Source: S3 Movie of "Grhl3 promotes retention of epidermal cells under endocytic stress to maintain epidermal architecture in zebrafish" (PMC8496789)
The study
The authors ask how an epithelium copes when its cells change shape abnormally. They use zebrafish embryos lacking the motor Myosin Vb (myoVb), already known to have disturbed membrane traffic and altered cell shape in the periderm (the outer epidermal layer), and test what the transcription factor Grhl3 does there, using morpholino knockdown, mutants and live imaging.

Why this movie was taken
It is one of two movies of the double knockdown, made alongside movies of each single knockdown. A grhl3;myoVb double morphant is filmed over the head periderm between 36 and 38 hpf. The grey signal is most likely lynEGFP from the cldnB:lynEGFP line (not stated in this caption), which marks cell borders and some internal membrane compartments. Single panel, cropped in time and area; each frame is a maximum intensity projection, 97 s apart. The printed clock runs from 00:00 to 51:44 (min:s). Scale bar 25 µm. Red arrows were added by the authors to point out cells of interest.

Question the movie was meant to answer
How do the shape and position of individual peridermal cells and their neighbours change, if at all, over this period when both genes are knocked down?

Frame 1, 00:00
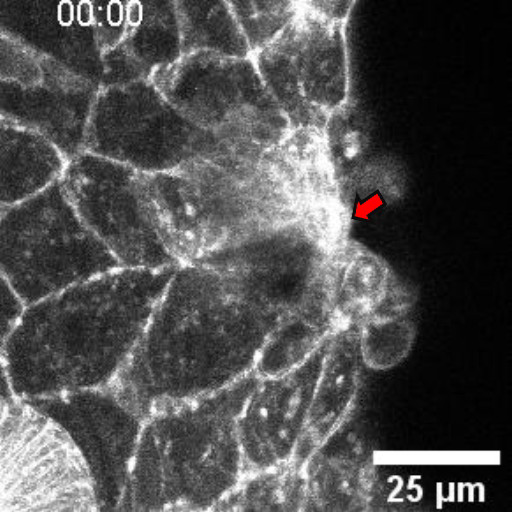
The periderm is the embryo's outermost epithelial sheet, a single layer of flat cells lying over the basal epidermis. Junctions seal each cell to its neighbours, so the sheet must stay continuous while its cells change shape. Myosin Vb normally carries recycling membrane back to the cell surface; without it, periderm cells accumulate lynEGFP-lined compartments and many round up (PMC4169241). Grhl3 is a transcription factor that, in other epithelia, controls junction, barrier and cytoskeletal genes. With both knocked down, the film tests whether misshapen cells stay in the sheet, round up or leave it.

Most cells are still joined in a closed polygonal network, outlined by the membrane marker (probably lynEGFP), although their sizes are very uneven. Bright puncta and ring-like compartments inside several cells fit the trafficking defect. The sheet is disturbed at the head margin: at the arrow, membrane is concentrated in a dense patch with strands running into it, suggesting a contracted or folded cell, though projecting a curved edge also adds brightness. On either side, rounded bodies about 10 µm across bulge beyond the surface while still joined to it. A fainter, blurred body of about the same size lies just outside the margin with no visible connection; it may already have been shed, or be a bleb mostly outside the imaged depth. The attached bodies could be cells being extruded or large membrane blebs; one frame cannot tell which.

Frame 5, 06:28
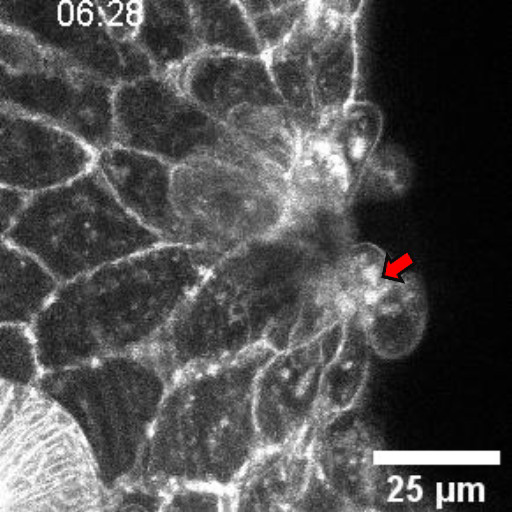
A contracted cell at the margin is lost from view within minutes. The dense membrane patch at the first arrow stays intact until 01:37, is much weaker by 03:14, and by 06:28 leaves a dim space, while bright membrane persists at a focus farther up the margin. The cell there probably moved out of the sheet or retracted toward that focus; I see no new free body leaving, so shedding is unproven. The faint body already outside the margin stays where it was.

Below the patch, the rounded body marked by the second arrow gains bright internal membrane, but its lower lobe keeps its size, about 12 by 10 µm, and moves outward only as far as the margin does, so it is not swelling. Another rounded body becomes clearly outlined beside the upper focus. Both stay attached, which fits extruding cells or large blebs equally well.

Neighbours respond: interior junctions shift up to 5–6 µm toward the margin, against about 1 µm for the lens and 2 µm for the upper edge, so drift is not the whole story. A small oval cell loses its clear upper outline, and strands now run from it to the lower focus. Probably these cells are pulled toward the foci by actomyosin tension, though force is not measured here.

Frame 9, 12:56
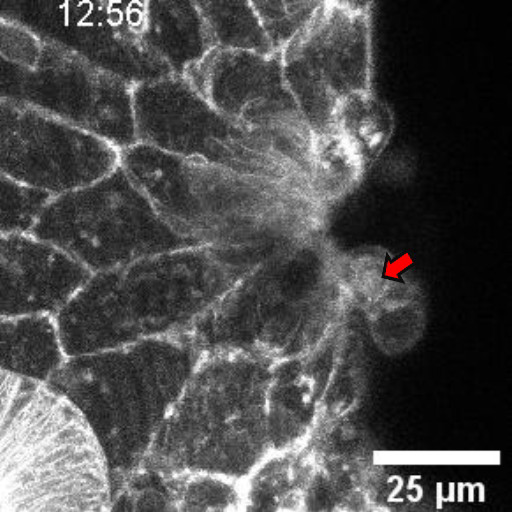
The periderm opens a gap where the dense patch was, and its neighbours are drawn toward that gap as the marginal cells beside it round up. A dim remnant holds the old contour until 09:42; by 11:19 it has gone and the margin is notched by roughly 8 µm between the two contracted sites. The cell that filled this place has probably been extruded, but retraction is possible because no departing body is caught.

At the upper site, the bright, irregular membrane mass becomes a compact, outlined body between 08:05 and 09:42, packed with bright compartments, beside the rounded body seen earlier. This favours whole cells rounding over small blebs, but neither detaches.

The oval cell behind the notch loses its smooth contour, and its membrane is now gathered into a fan of strands converging there. Probably its surface is stretched and pleated by pulling, although the underlying basal layer may contribute to the projection. Interior junctions shift another 3–5 µm toward the margin. The lens and upper margin move about 2 µm too, so part is drift, but the lower rounded body hardly moves, so the cells between are crowded against it.

That lower body loses its bright internal membrane, so its earlier gain was temporary. Interior junctions remain continuous: away from the notch, the cells deform without separating.

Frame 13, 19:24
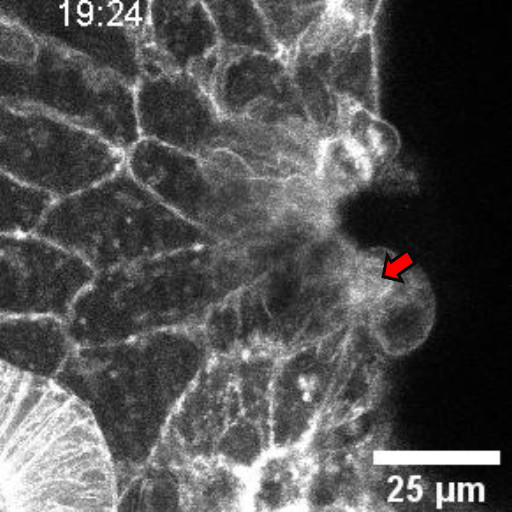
Cell borders around the lower contracted site become frayed with fine processes, while the two rounded groups remain attached. The single curved border running into that site gives way to several strands by 17:47, and short strands a few micrometres long extend from the border of the cell just inward. These could be surface pleats under tension or overlapping borders in projection, but basolateral projections are at least as likely: in companion films from this study they are abundant and motile in double morphants and sparse in controls.

The lower body's two lobes now share a smoother outer contour, which reaches little farther out than the margin's own drift. At the upper site, the compartment-packed body becomes a thick bright rim around a darker core. Neither shows a completed extrusion. The faint body outside the upper site has dimmed strongly and gives way to a diffuse cloud by 19:24; it may be dispersing or moving out of the imaged depth.

The upper fan loses many fine strands by 19:24, leaving a diffuse sheet and a few thin curves; local relaxation or a change in projected depth could explain this. Interior junctions, lens and margin now shift together by about 1–2 µm, so there is little evidence of further bulk convergence. A network and small polygonal outline emerge within a cell near the lens, perhaps basal-cell borders or internal membrane.

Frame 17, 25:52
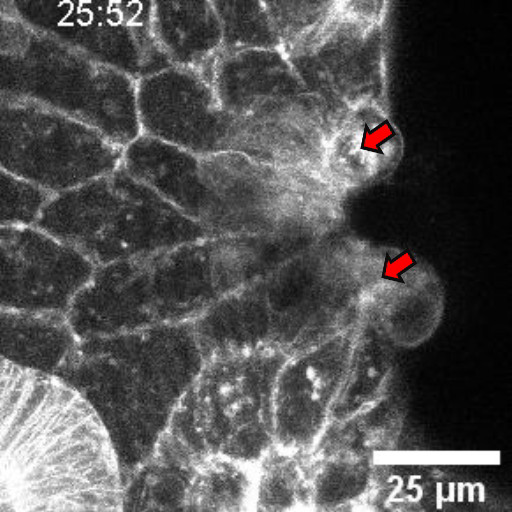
The periderm cells below the lower contracted site regain simpler, aligned borders, while the rounded cells stay attached to the sheet. By 24:15 several strands have resolved into one nearly straight border, ending in a bright node at the base of the lower rounded body, and most short strands across the cell just inward have faded, though a thin one remains. The strands therefore turn over within minutes; basolateral projections may have withdrawn, slack membrane may have been pulled flat, or border overlap may have changed. The lasting convergence suggests that these cells remain anchored to the rounding cell.

The upper pair becomes one compact dome with bright compartments inside a smooth outer contour, probably through closer packing or overlap; fusion is not shown. The faint cloud just outside it disappears by 25:52, possibly shed material drifting off, but no attached cell leaves. The outer margin shifts about 2 µm outward, carrying both bodies, while several interior junctions barely move.

Near the lens, the network and small polygon give way to separate puncta and rings, favouring remodelling internal membrane over stable basal-cell borders, although depth may contribute.

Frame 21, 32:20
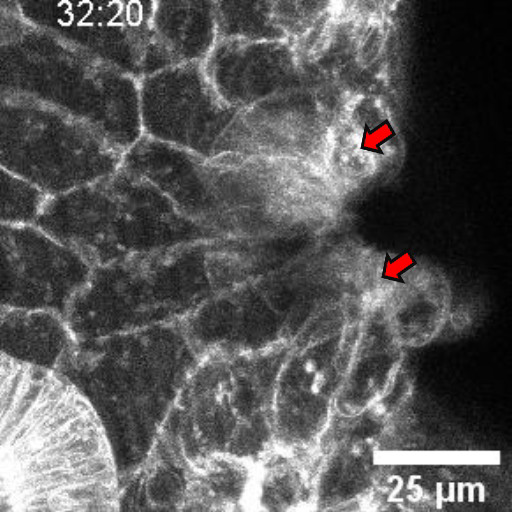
The lower rounded cell is still anchored to the sheet, and a new protrusion or neighbouring rounded body appears at its outer face. A faint haze is evident there at 29:06, brightens more than threefold by 32:20 and widens, and then contains a small ring about 4 µm across. This could be a bleb or shed vesicle, either consistent with a failing or extruding cell, or a body moving into the imaged depth, since the haze starts blurred. The cell itself does not leave. Its dark interior gains a sharper rim, perhaps a vacuole or the nucleus.

Beneath it, the nearly straight border separates into two roughly parallel strands that still converge on the node, and fine oblique strands return across the cell just inward. The strands therefore come and go at the same borders, which fits active basolateral projections as well as fluctuating tension on anchored cells. The neighbouring margin cell becomes a closed oval pointing toward the node.

Above the upper body, which stays attached, the smooth margin breaks into loops and puncta, suggesting that surface remodelling extends to another cell, although projected depth may contribute. Interior junctions show little net movement, so the changes remain local.

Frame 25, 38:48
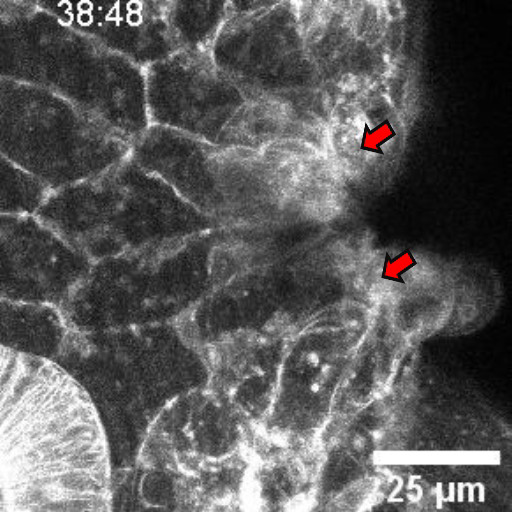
The lower rounded cell now carries a smooth dome at its outer face: the haze with its small ring fills out after 33:57, and by 38:48 its contour reaches about 9–10 µm beyond the original one, its base still on the cell. A large bleb where membrane has lost its cortical support, or swelling of a failing cell, would fit. However, deeper tissue comes into the projection just below it over the same minutes, so some of the apparent growth may be the dome moving into the imaged depth. Extrusion remains incomplete.

Its neighbours stay anchored at the node. The paired strands are a single taut border by 33:57, which bends slightly by 38:48, while the oval margin cell loses its closed lower loop and narrows.

Nearer the lens, a compartment-rich cell is being pinched: its border starts to indent by 35:34, the indentation deepens by 38:48, and a rounded outline appears below it. This cell may be contracting or folding, or an underlying cell may be emerging. The upper body's contour merges into a smoother, broader margin without detaching, and the margin spreads about 3 µm outward. Interior junctions and lens rise together about 2 µm, mostly drift.

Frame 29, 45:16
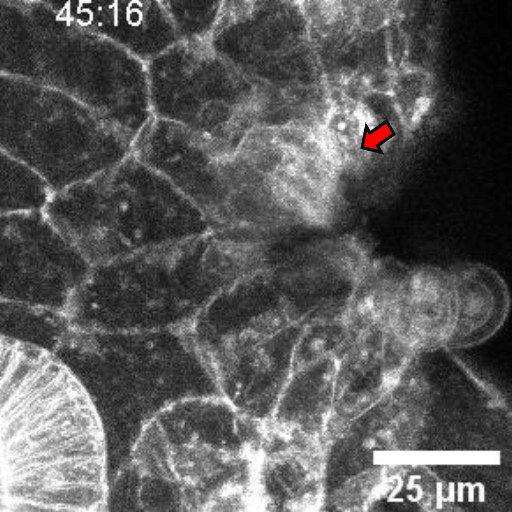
The sheet changes its neighbour contacts nearer the lens: the indentation in the compartment-rich cell deepens into a wedge, and by 43:39 a continuous border runs from it to the bright hub. This leaves a rounded cell about 23 µm across on the lens side and a narrow compartment-bearing cell on the margin side. Either one cell has been pinched in two in outline, or two overlapping cells have separated in the projection; the change is not reversed by 45:16.

The lower rounded cell fills with membrane. Its dark core is gone by 40:25, and its dome, barely larger now and sharply outlined, contains a second nested contour. This layering could be repeated blebbing beneath an older bleb, or a shrinking cell body inside a detached envelope; both fit a failing cell. It has still not left the sheet.

The long border stays attached to the node through 42:02, breaks into separate segments at 43:39, and by 45:16 is clearest as a segment with a bright tip well short of the node. The tip does not retract between these frames, so recoil is not shown. Because flat tissue with its own long border also comes into view beneath the body, the link may have been remodelled or have left the projected depth. Other strands still reach the body.

At the upper site, compartments brighten beside the arrow and the margin above breaks again into loops. Interior junctions stay continuous.

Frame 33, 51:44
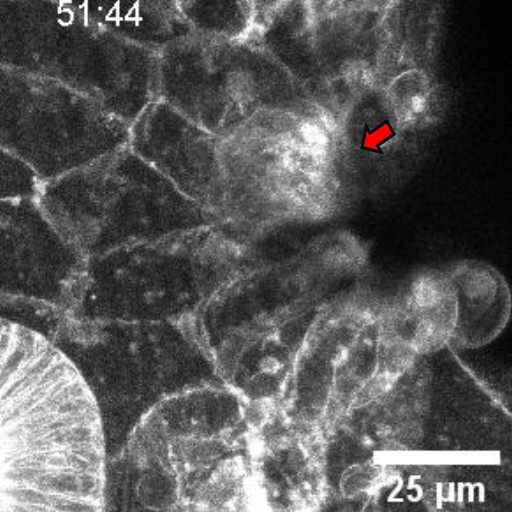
A second marked cell is lost from view: the compartment-packed body at the upper arrow, bright at 45:16, is gone by 46:53, leaving a dark space beside a sharp new edge. The loss takes less than one 97 s interval and is local, since interior cells keep their brightness and pattern. Abrupt release of a rounded cell fits best, but no freed body is seen, so collapse or a local change in depth remains possible.

The cell behind it, no longer masked or held at that edge, gathers its membrane there: strands at the edge curve into arcs by 48:30 and end as a rounded mass about 25 µm across with a bright outer patch. Probably it is contracting or bulging in turn. Below the notch, the free end of the next cell stands out as a rounded lobe from 46:53, with a dark cleft between it and the lower body, so contact there is probably weakening too.

The lower bleb keeps its envelope while its inner contour shrinks to a small cap, favouring loss or retraction of its contents over further expansion. It remains attached.

Just inward, a ring about 3–4 µm across sharpens by 48:30 and becomes irregular by 51:44, probably a transient large vesicle. The bright border tip barely moves and resolves partly into a ring at 50:07. Interior junctions stay continuous and drift with the lens, so the failure stays at the margin.

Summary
The periderm is a one-cell-thick sheet that must stay sealed while its cells change shape. In this double morphant it fails at the head margin. Between 01:37 and 11:19 a contracted cell, seen as a dense membrane patch, is lost and a notch opens, while cells on either side round up. Interior junctions move up to about 10 µm toward the notch by 12:56, against about 3 µm for the lens, so the cells between shorten; probably they are pulled by tension. Bulk convergence then largely stops, but fine strands at the borders keep appearing and fading.

By 25:52 both rounded groups form attached domes. The lower one gains an outer dome from 29:06 to 38:48, fills with nested membrane by 45:16, and is still attached at 51:44. The upper, compartment-packed body disappears abruptly between 45:16 and 46:53, and the cell behind it gathers into a bright, rounded mass. Nearer the lens, an indented cell outline resolves into two by 43:39. Interior cells remain joined throughout, so the failure is local.

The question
The movie answers largely. Marked cells contract, round and bulge outward, and two are lost from view at their arrows (01:37 to 06:28; 45:16 to 46:53), each leaving a dark space. The lower one remains attached. Neighbours are drawn in and then round up themselves, while interior cells mostly drift. This fits extrusion spreading from cell to cell, but no departing body is caught, so retraction or loss from the projected depth is not excluded. Companion films support extrusion: in the other double morphant, contracted cells vanish and a dark gap widens; in the myoVb morphant, rounded cells cluster but largely stay; in the grhl3 morphant, the network stays closed and no cell is seen leaving. That points to the combined loss, though each is one cropped embryo.

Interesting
First, convergence is early and is not reversed: the span from an interior junction to the margin at the notch shortens from about 57 to 42 µm by 12:56 and stays short, while a similar span to the intact upper margin shortens only about 3 µm. Rotation of the whole head is therefore an unlikely sole cause. In zebrafish embryonic epithelium, contraction of an actomyosin ring drives extrusion (PMC5665469), so pulling is plausible. Moderate confidence; laser-cut the borders and measure recoil, with a myosin reporter and full z-stacks.

Second, the lower cell's dome appears over about ten minutes, then holds a shrinking inner contour inside a persistent envelope (33:57 to 51:44). This could be repeated blebbing or a dying cell inside detached membrane, and part of the growth may be the dome entering the imaged depth, because other tissue comes into view below it at the same time. Sure of the layering, unsure of the cause; add F-actin, a caspase reporter and a membrane-impermeant dye.

Third, fine strands at neighbour borders appear and fade within minutes. They could be surface pleats, but basolateral projections, prominent in double morphants in a companion film and sparse in the control, may explain them better and would suggest weak lateral adhesion. Low confidence, because basal cells may project into view; use mosaic, periderm-only membrane label with single-plane imaging.

